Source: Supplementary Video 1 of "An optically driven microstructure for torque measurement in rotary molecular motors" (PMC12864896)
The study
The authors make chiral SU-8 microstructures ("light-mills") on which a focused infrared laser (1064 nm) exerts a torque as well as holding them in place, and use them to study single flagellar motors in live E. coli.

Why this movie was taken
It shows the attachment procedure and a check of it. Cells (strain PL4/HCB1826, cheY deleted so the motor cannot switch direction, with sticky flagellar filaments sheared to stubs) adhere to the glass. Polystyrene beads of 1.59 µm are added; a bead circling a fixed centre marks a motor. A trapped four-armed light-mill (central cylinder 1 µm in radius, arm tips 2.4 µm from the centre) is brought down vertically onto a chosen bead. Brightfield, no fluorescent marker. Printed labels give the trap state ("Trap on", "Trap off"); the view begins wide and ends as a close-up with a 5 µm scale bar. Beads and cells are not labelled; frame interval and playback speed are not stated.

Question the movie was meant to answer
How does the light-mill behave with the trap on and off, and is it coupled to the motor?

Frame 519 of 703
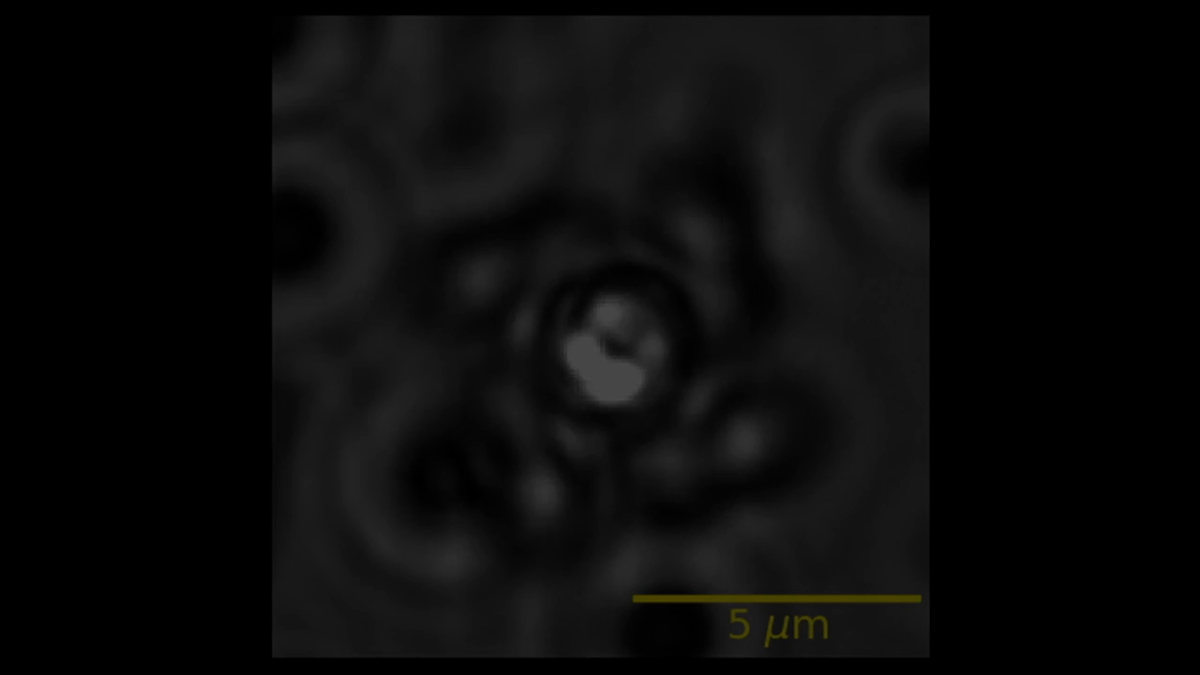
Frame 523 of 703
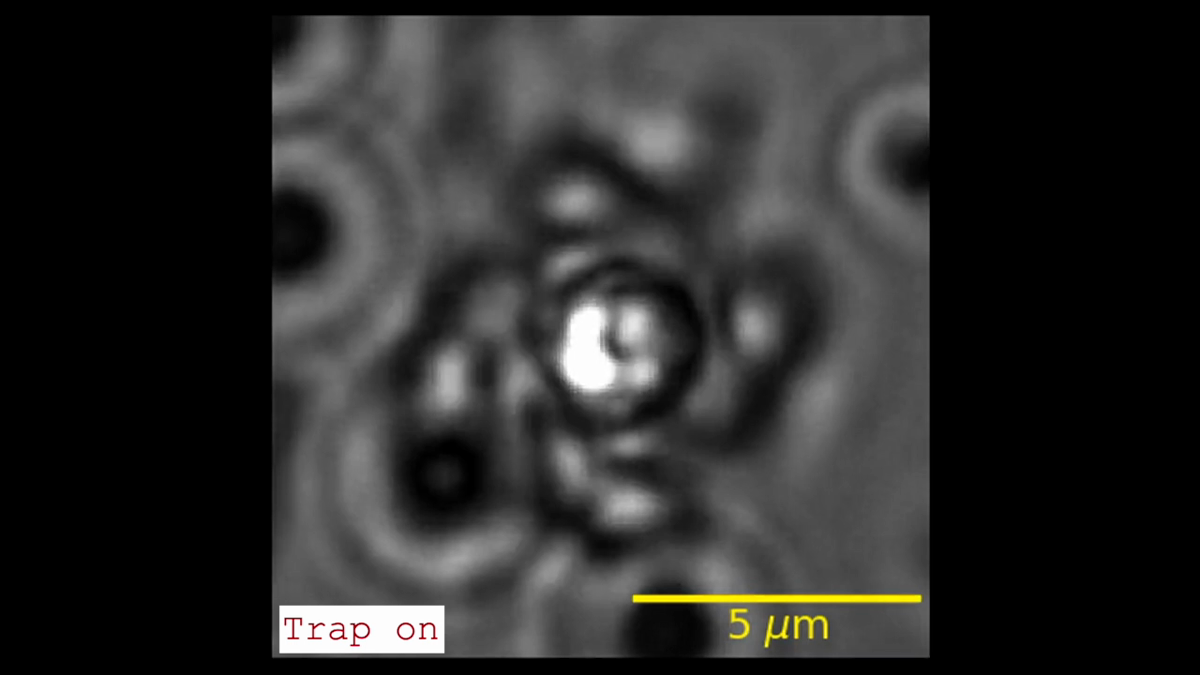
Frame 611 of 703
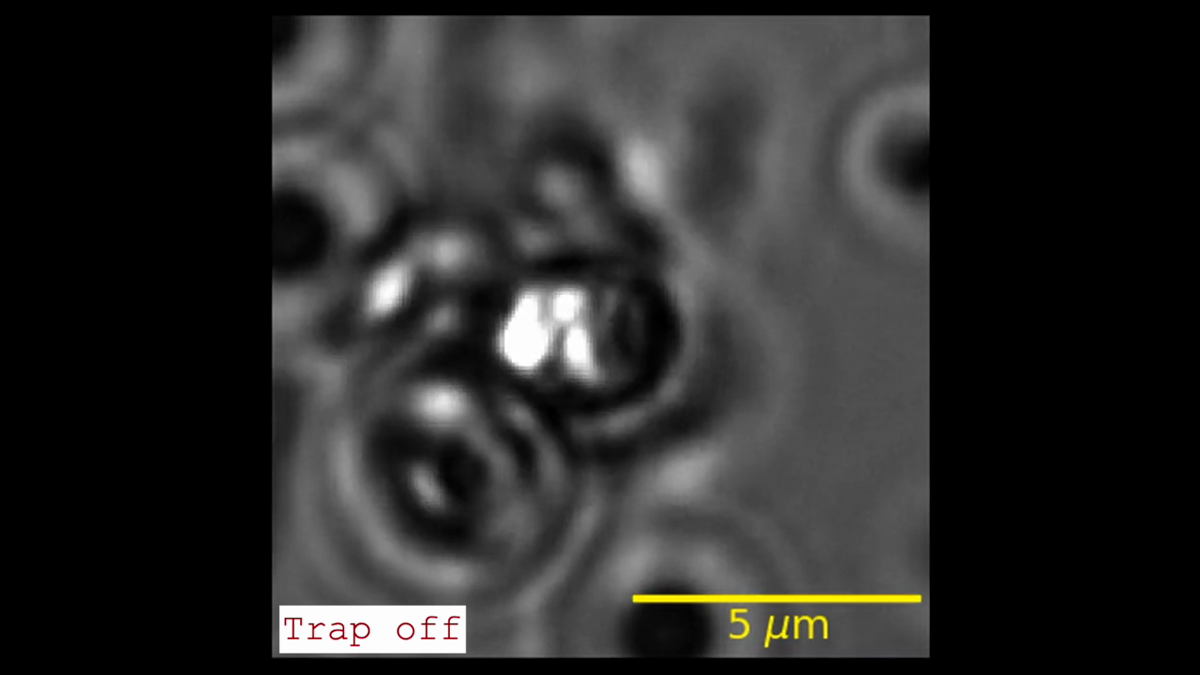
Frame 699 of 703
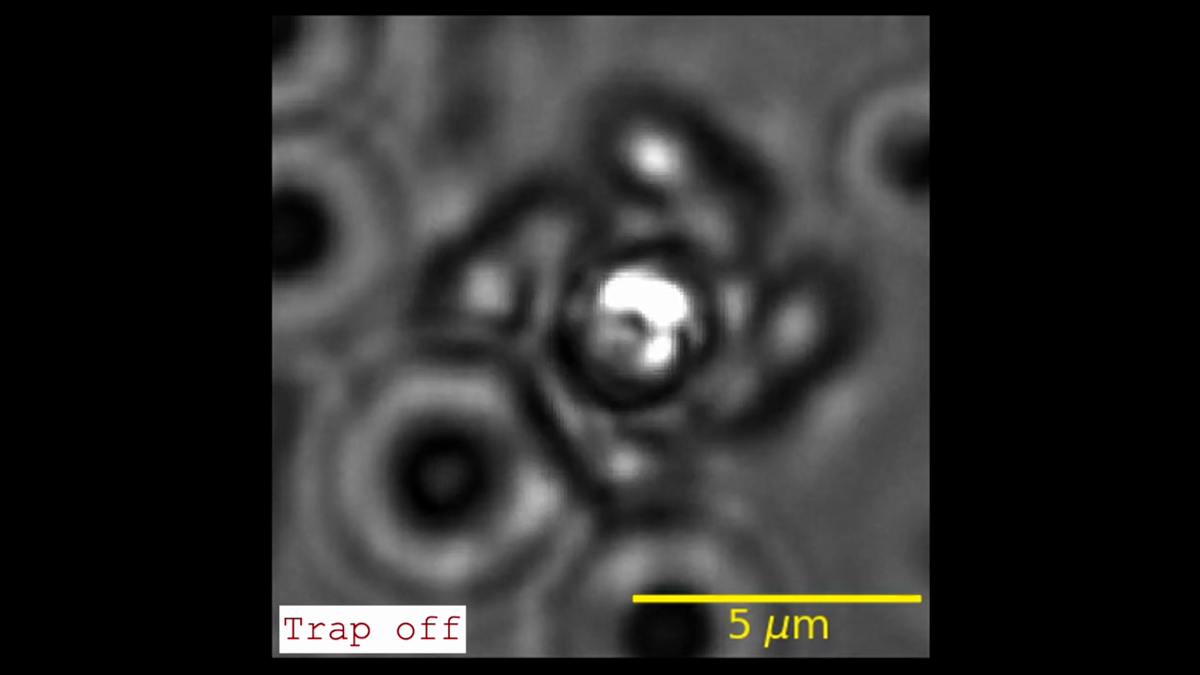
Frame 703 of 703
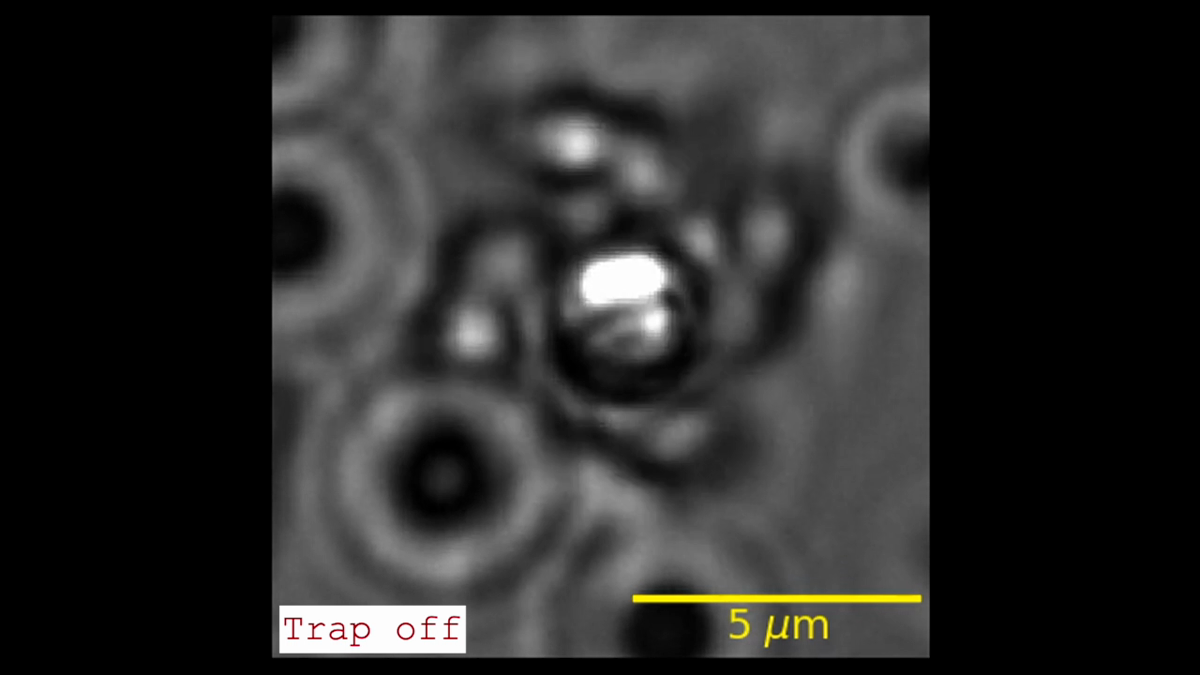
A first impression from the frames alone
The tilt seems fixed in the lab while the laser spins the mill, but fixed in the mill while the motor drives it. Seen: with the trap on, the brighter side of the core stays left or below through complete turns of the arms, or the core evens out. With the trap off, the bright side travels around with the axis, on the side toward which the axis is displaced, and the arms advance at the same pace as the orbit. The same side of the mill therefore always leans outward. Established: the hook is a flexible universal joint, able to pass rotation between misaligned axes. Inference: trapped, the hook would act as a true universal joint, with the mill spinning about an axis held by light. Released, the mill and bead would swing as one rigid off-axis body, so the lean could come from where the bead stuck rather than from motor-driven hook bending. The earlier explanation did not separate these. If true, one assembly changes its mode of torque transmission when the trap is switched.

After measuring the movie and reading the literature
Mill's fixed lean predates contact with the motor
In one light-driven micro-propeller, the lean stays roughly fixed in the room while a laser holds it and turns with the propeller when a bacterial motor swings it freely, but a similar fixed lean is already there before the propeller touches the motor, so the movie does not show that the bacterium's flexible joint causes it.

A flagellar motor turns a light-mill through a bead and a flexible stub. The first reader saw the mill lean in a fixed lab direction while the laser held it, and in a fixed mill direction once released, and proposed that one assembly changes how torque is passed on.

First, what could not be tested: nothing in this single assembly assigns the lean to the hook. The one available control, the same mill before contact, speaks against the hook as necessary cause. While the stage was still sliding beneath the freely trapped mill, the core's bright side was already on the left in 121 of 121 frames, and within 45 degrees of the later close-up direction in 89; the arm hub agreed in 110.

The observation itself holds. In the trapped close-up the asymmetry lies within 45 degrees of -150 degrees in 37 of 40 frames. With the trap off it points outward in 48 of 48 close-up frames, within 45 degrees of radial in 32. Arms and orbit advance together in both trap-off segments, slopes 1.02 and 1.003. The lean follows less exactly: the dipole turned 555 degrees while the arms turned 488.

One correction is needed. The trapped mill seems to turn slowly counter-clockwise, but this is a strobe effect of four identical arms. A once-per-turn component appears only when one arm spacing is subtracted per sampled frame, in both halves and above a permutation null. True motion is therefore clockwise, as the paper says optical torque should be. It also means the trapped lean is not purely lab-fixed: 0.149 is fixed, about 0.060 turns with the mill, though a circular-shift null leaves that size soft.

Several results cut against a simple trap-set lean. The dipole about doubles after contact, and in the wide view after contact only 14 of 32 frames lie within 45 degrees of -150. A leftward bias remains in the wide view with the trap off, so imaging may contribute. Yet the second proxy does not grow on contact, and the direction does not match a lean pulled from the motor's anchor, near -75 degrees (inference).

The released mode is ordinary: a hindered bead rotates only about the motor axis (PMC9133114), and the source paper's drag formula assumes it. A joint without bending stiffness would spin and revolve at different rates (PMC4686982). Whether the released lean comes from where the bead stuck or from hook bending is untested.

What is left as new is the two-state comparison in one mill, and that its held lean mostly predates the motor.

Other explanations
1. Hook as universal joint sets the trapped lean (about 15% as main cause). For: dipole grows on contact; the paper says stub compliance lets the mill turn while held. Against: a leftward lean in 121 of 121 frames before contact; direction does not fit the geometry; hub proxy does not grow.
2. Illumination or imaging artefact (about 15%). For: no calibration; about 5% of the core box saturates; wide trap-off frames keep a lab mean of 0.078 (se 0.038) pointing left, 142 deg, with 23 of 34 trap-off frames (443-509) in the left half, so it may explain up to half of the wide-view asymmetry. Against: over whole close-up turns the trap-off mean is 0.045-0.062 at about 90-125 deg; five of six stuck beads have ring dipole 0.024 or less, the sixth 0.07.
3. Trap-off lean from hook bending rather than from where the bead stuck: cannot be separated. The 1:1 lock fits a stiff, wall-hindered or torsionally loaded joint alike.
4. False lock from four-fold symmetry: unlikely; trap-off steps are about 14 and 32 deg per two frames, and both segments give slope near 1.

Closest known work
PMC12864896 (source, opened): same joint idea for the trapped state and a rigid orbit in the drag formula; no tilt analysis.
PMC9133114, Dynamic stiffening of the flagellar hook (opened, passages), nearest outside paper: a bead hindered by the surface cannot spin about its tilted stub and can only rotate about the motor axis. Same as the released mode; no trap.
PMC4686982, Torque-induced precession (opened, passages): a hook without bending stiffness gives spin and slower revolution at different rates; here arms and orbit are 1:1.
PMC5339722, magnetic tweezers (opened, passages): external torque on hook-tethered beads, tilted orbits; no held-versus-released lean.
PMC6874566, hook as universal joint (abstract only).
Left as new: the two-state comparison of lean in one mill, and the finding that the held lean mostly predates contact.

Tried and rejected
Highlight-seeking core centre: drawn to the highlight, replaced by a rim fit. Highlight minus hub in the wide view gave +30 to +40 deg before contact, opposite to the rim dipole; the hub itself sits left-below the rim centre, so the sign depends on the reference. Arm angle in 611-625: not used. Trap-on motion read as counter-clockwise: rejected by the alias scan. The same scan before contact, frames 1-165, gives R2 0.23 at 90 deg (null 0.04); frames 193-240 do not single it out (0.095 at 90, 0.083 at 270). After contact, slowed, 379-425, step 0 gives 0.20 (null 0.13), amplitude 0.033. Even-numbered frames: not available. Frames 427-441 looked frozen; they are a near-standstill under the trap-on label, consistent with the stall the paper describes. Two scripts stopped on index errors after printing the results used.

